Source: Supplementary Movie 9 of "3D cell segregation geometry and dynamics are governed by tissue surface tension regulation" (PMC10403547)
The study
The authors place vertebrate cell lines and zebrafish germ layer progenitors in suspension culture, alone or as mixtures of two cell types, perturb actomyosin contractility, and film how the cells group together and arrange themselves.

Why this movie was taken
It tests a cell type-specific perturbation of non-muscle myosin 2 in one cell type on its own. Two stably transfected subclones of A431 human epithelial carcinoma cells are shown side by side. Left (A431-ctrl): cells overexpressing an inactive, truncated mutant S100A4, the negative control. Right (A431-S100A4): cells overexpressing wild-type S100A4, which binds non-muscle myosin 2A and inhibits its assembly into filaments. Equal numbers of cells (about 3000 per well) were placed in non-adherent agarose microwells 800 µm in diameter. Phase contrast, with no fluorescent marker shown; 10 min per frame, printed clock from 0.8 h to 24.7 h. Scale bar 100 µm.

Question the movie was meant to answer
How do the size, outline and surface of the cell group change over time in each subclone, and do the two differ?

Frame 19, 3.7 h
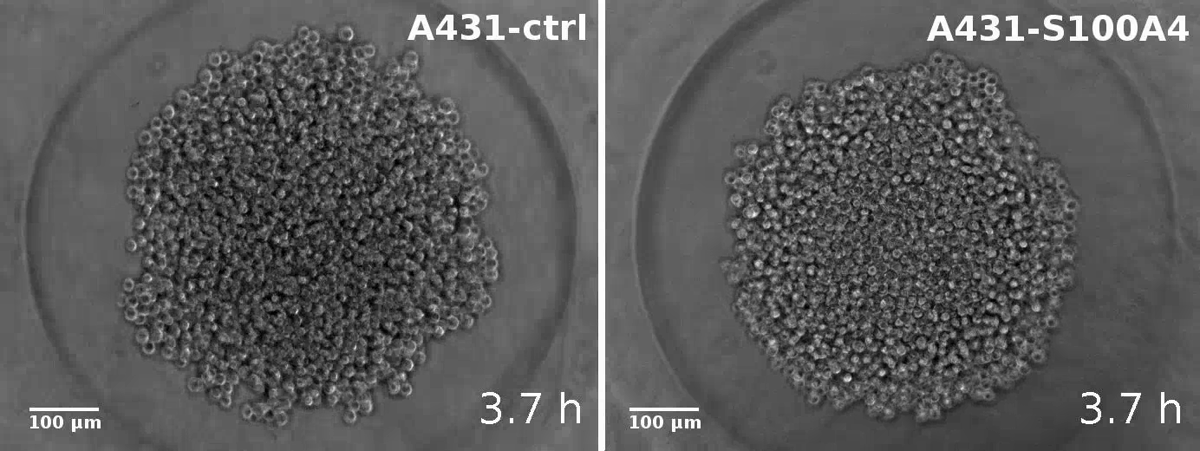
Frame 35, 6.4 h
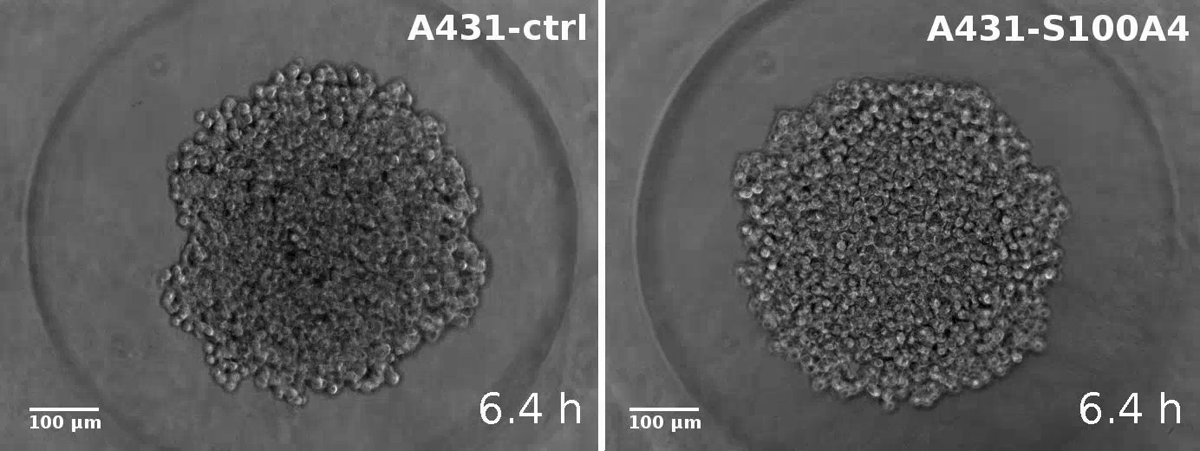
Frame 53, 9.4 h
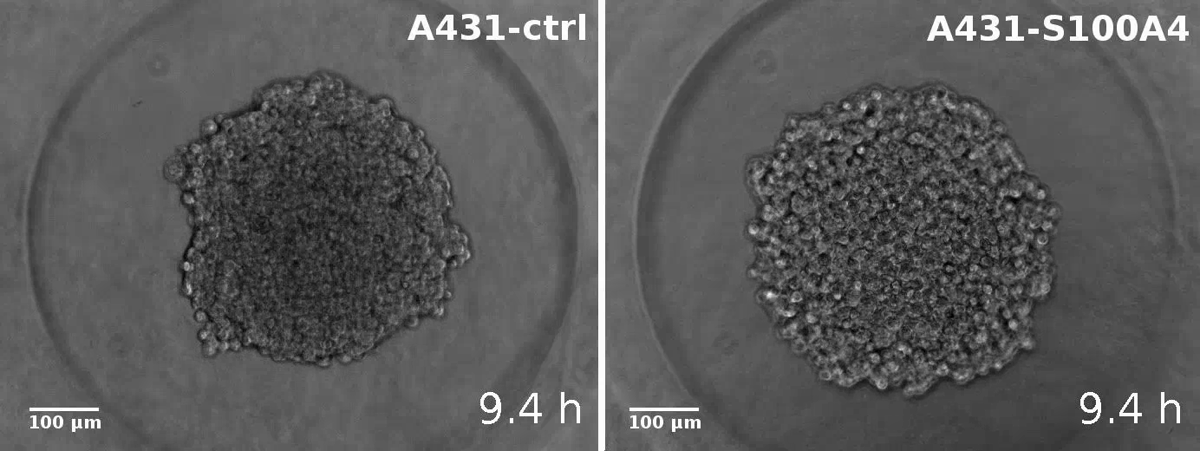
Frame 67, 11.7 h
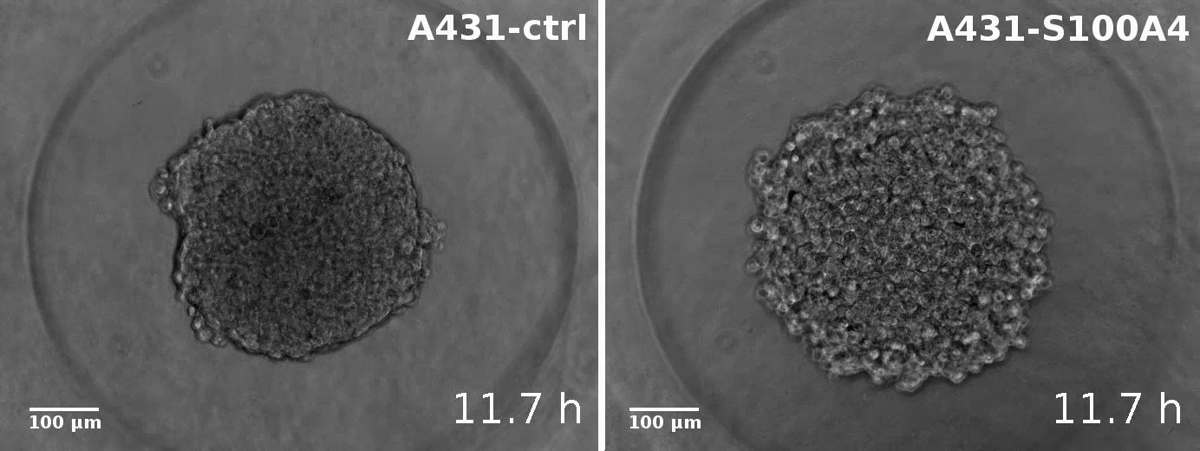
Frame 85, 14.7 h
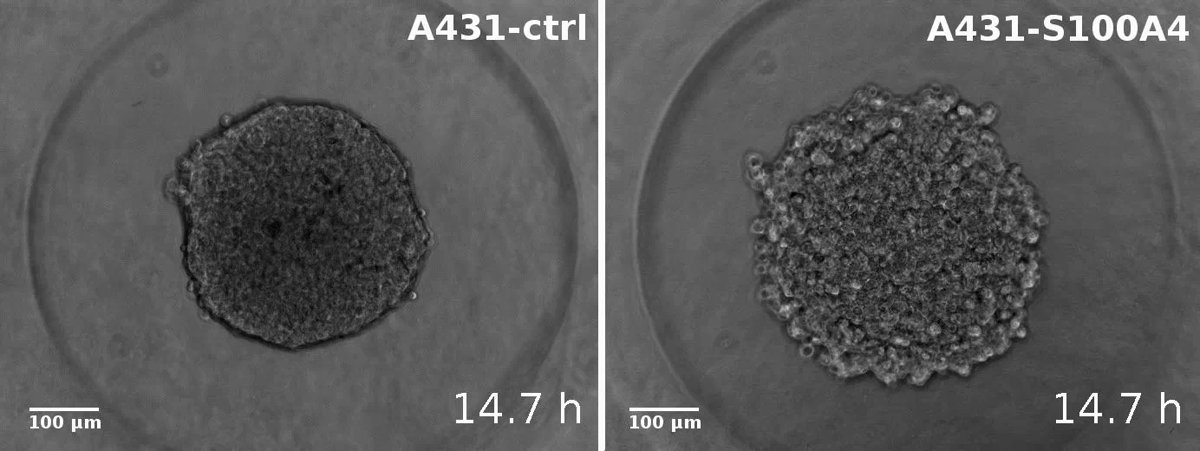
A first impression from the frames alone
The smooth surface starts in patches and extends along the rim, with an early smooth stretch in the concave flank. Seen: at about 8.9 to 9.4 h a continuous dark smooth edge already runs along part of the notched, concave flank while most other rim cells still bulge. By 10.2 to 12.2 h smooth stretches also run around the base and opposite flank, leaving clusters between them. Uniform gradual smoothing would not predict this. Inference: surface cells may link their cortices into supracellular arcs that nucleate locally and extend, like a purse string. A concave bay might favour this because neighbours already touch broadly. Chance or local thickness could also choose the site.

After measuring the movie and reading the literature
Aggregate edge smooths unevenly, no spread shown
In one filmed ball of carcinoma cells, the edge turned smooth and dark at different times in different places while a few clumps stayed bumpy longer, but the film does not show that smoothing starts in hollows or spreads along the rim.

What could not be tested comes first. There is one A431-ctrl well in phase contrast, no replicate, no actin or myosin marker and no depth information. Cause and mechanism are therefore untested, and the claims below apply to this one well.

A431-ctrl cells start as a loose, knobbly disc and tighten into a compact body with a smooth dark outline; cells with wild-type S100A4 stay berry-like. The first reader saw smoothing begin in a hollow and run along the rim, and proposed purse-string arcs.

I traced the outline in every frame and measured roughness by contour excess and by rim texture, plus edge darkness and curvature by angle. Smoothing is real: control roughness falls from 0.079 at frame 35 to 0.031 at frame 70, while S100A4 stays at 0.078-0.095. It is uneven: 2-6 dark arcs coexist in frames 42-70, and three clusters stay bumpy longest by eye and by geometry, although texture does not single out the upper-left one. The two roughness timings agree only loosely (0.28), and the onset rule also fires in part of the S100A4 rim, so exact onset times are soft.

The left hollow darkens first, at frames 36-41. Yet at frame 53 its roughness is ordinary (44th and 60th percentile), and part of the cue is directional shading shared with the S100A4 panel. The dark arc grows from 30 to 44 degrees by frame 42, then barely changes until 75. Newly smooth places are not unusually beside old ones, but this test misses noisy fronts. Curvature relates to onset in the predicted direction in 18 of 18 tests but significantly in 1 of 18. Five of 7 hollows are early by geometry, only 2 of 7 by texture. Convex places are rougher at frames 42-54 in the control, which favours the first reader but also follows if clumps are both convex and bumpy.

The simplest account is compaction over an uneven rim: a shared decline times fixed unevenness reproduces most of the spread, except the late tail by geometry. A straight dark line behind the lower-left cluster at frames 54-63 remains unexplained: a taut edge, or a contour at another depth.

The paper reports smooth end states, perimeter curves and stretched surface cells, not the order of smoothing. The nearest opened work shows cables at concave edges of epithelial gaps and cable-like smooth spheroid edges. What is left as new is a one-well description.

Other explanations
1. Supracellular actomyosin arcs that nucleate and extend (about 10%). For: 2-6 separate arcs that merge; straight dark edge behind 1 of 3 clusters; smoothing absent in the myosin-inhibited panel. Against: the earliest arc gains only about 20 degrees over frames 38-75, mostly by frame 42; no neighbour effect beyond spatial correlation (weak test). Untested: actin, myosin, laser cutting.
2. Concavity picks the starting site (about 12%). For: left bay darkest first; rho positive in 18 of 18 tests; 5 of 7 bays early by geometry; roughness follows convexity across the rim at frames 42-54 in ctrl (0.36-0.49; 0.37 at frames 46 and 54) against about 0.1 in S100A4, though this also follows if clusters are both convex and bumpy. Against: 1 of 18 tests significant; only 2 of 7 bays early by texture; same relation 0.13-0.15 by texture; bays at 2 and 122 degrees late by geometry (72, 69); mildly convex upper-right stretch at the 7th roughness percentile by frame 60.
3. Optical contribution to the left-bay edge (about 50% as a part cause, not exclusive). For: directional darkness in the S100A4 panel too; left bay ordinary in roughness at frame 53. Against: that bias is a few grey levels, while left contrast grew from -28 (frame 20) to -50 (46).
4. Overlap in depth: the edge only seems to pass behind clusters. Not testable in this projection.

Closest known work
Nearest, opened: PMC4510701. In epithelial gaps, continuous actomyosin cables favour concave tissue edges. Same: the curvature-guided cable idea. Differs: adherent sheets with actin stained, not a free aggregate.
PMC11696905 (opened): smooth MCF7 spheroid edges carry actin cable-like structures while control edges have protruding cells. Differs: spreading on matrix, no time order along the rim.
PMC3563668 (opened): aggregate roughness linked to surface tension; end states.
PMC6361217 (opened): aggregation and compaction phases by projected area; no rim map in passages read.
PMC12527913 (abstract only): purse string at concave edges.
Left as new: only a description, in one well, of uneven timing of rim smoothing in a compacting non-adherent aggregate. The mechanism is not shown.

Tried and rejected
Stricter 3-pixel segmentation failed on late frames. Dark-rim contrast as a smoothness measure: directionally biased. Curvature against onset: 18 tests, 1 significant; simulated links of 0.3 found in 88% and 0.5 always, so a strong link is unlikely but a weak one is open. Neighbour-spread test: no effect, but little power with jitter. Ectoderm-ctrl: no smoothing to time. Seven literature searches gave no direct match; they cover titles and abstracts only.

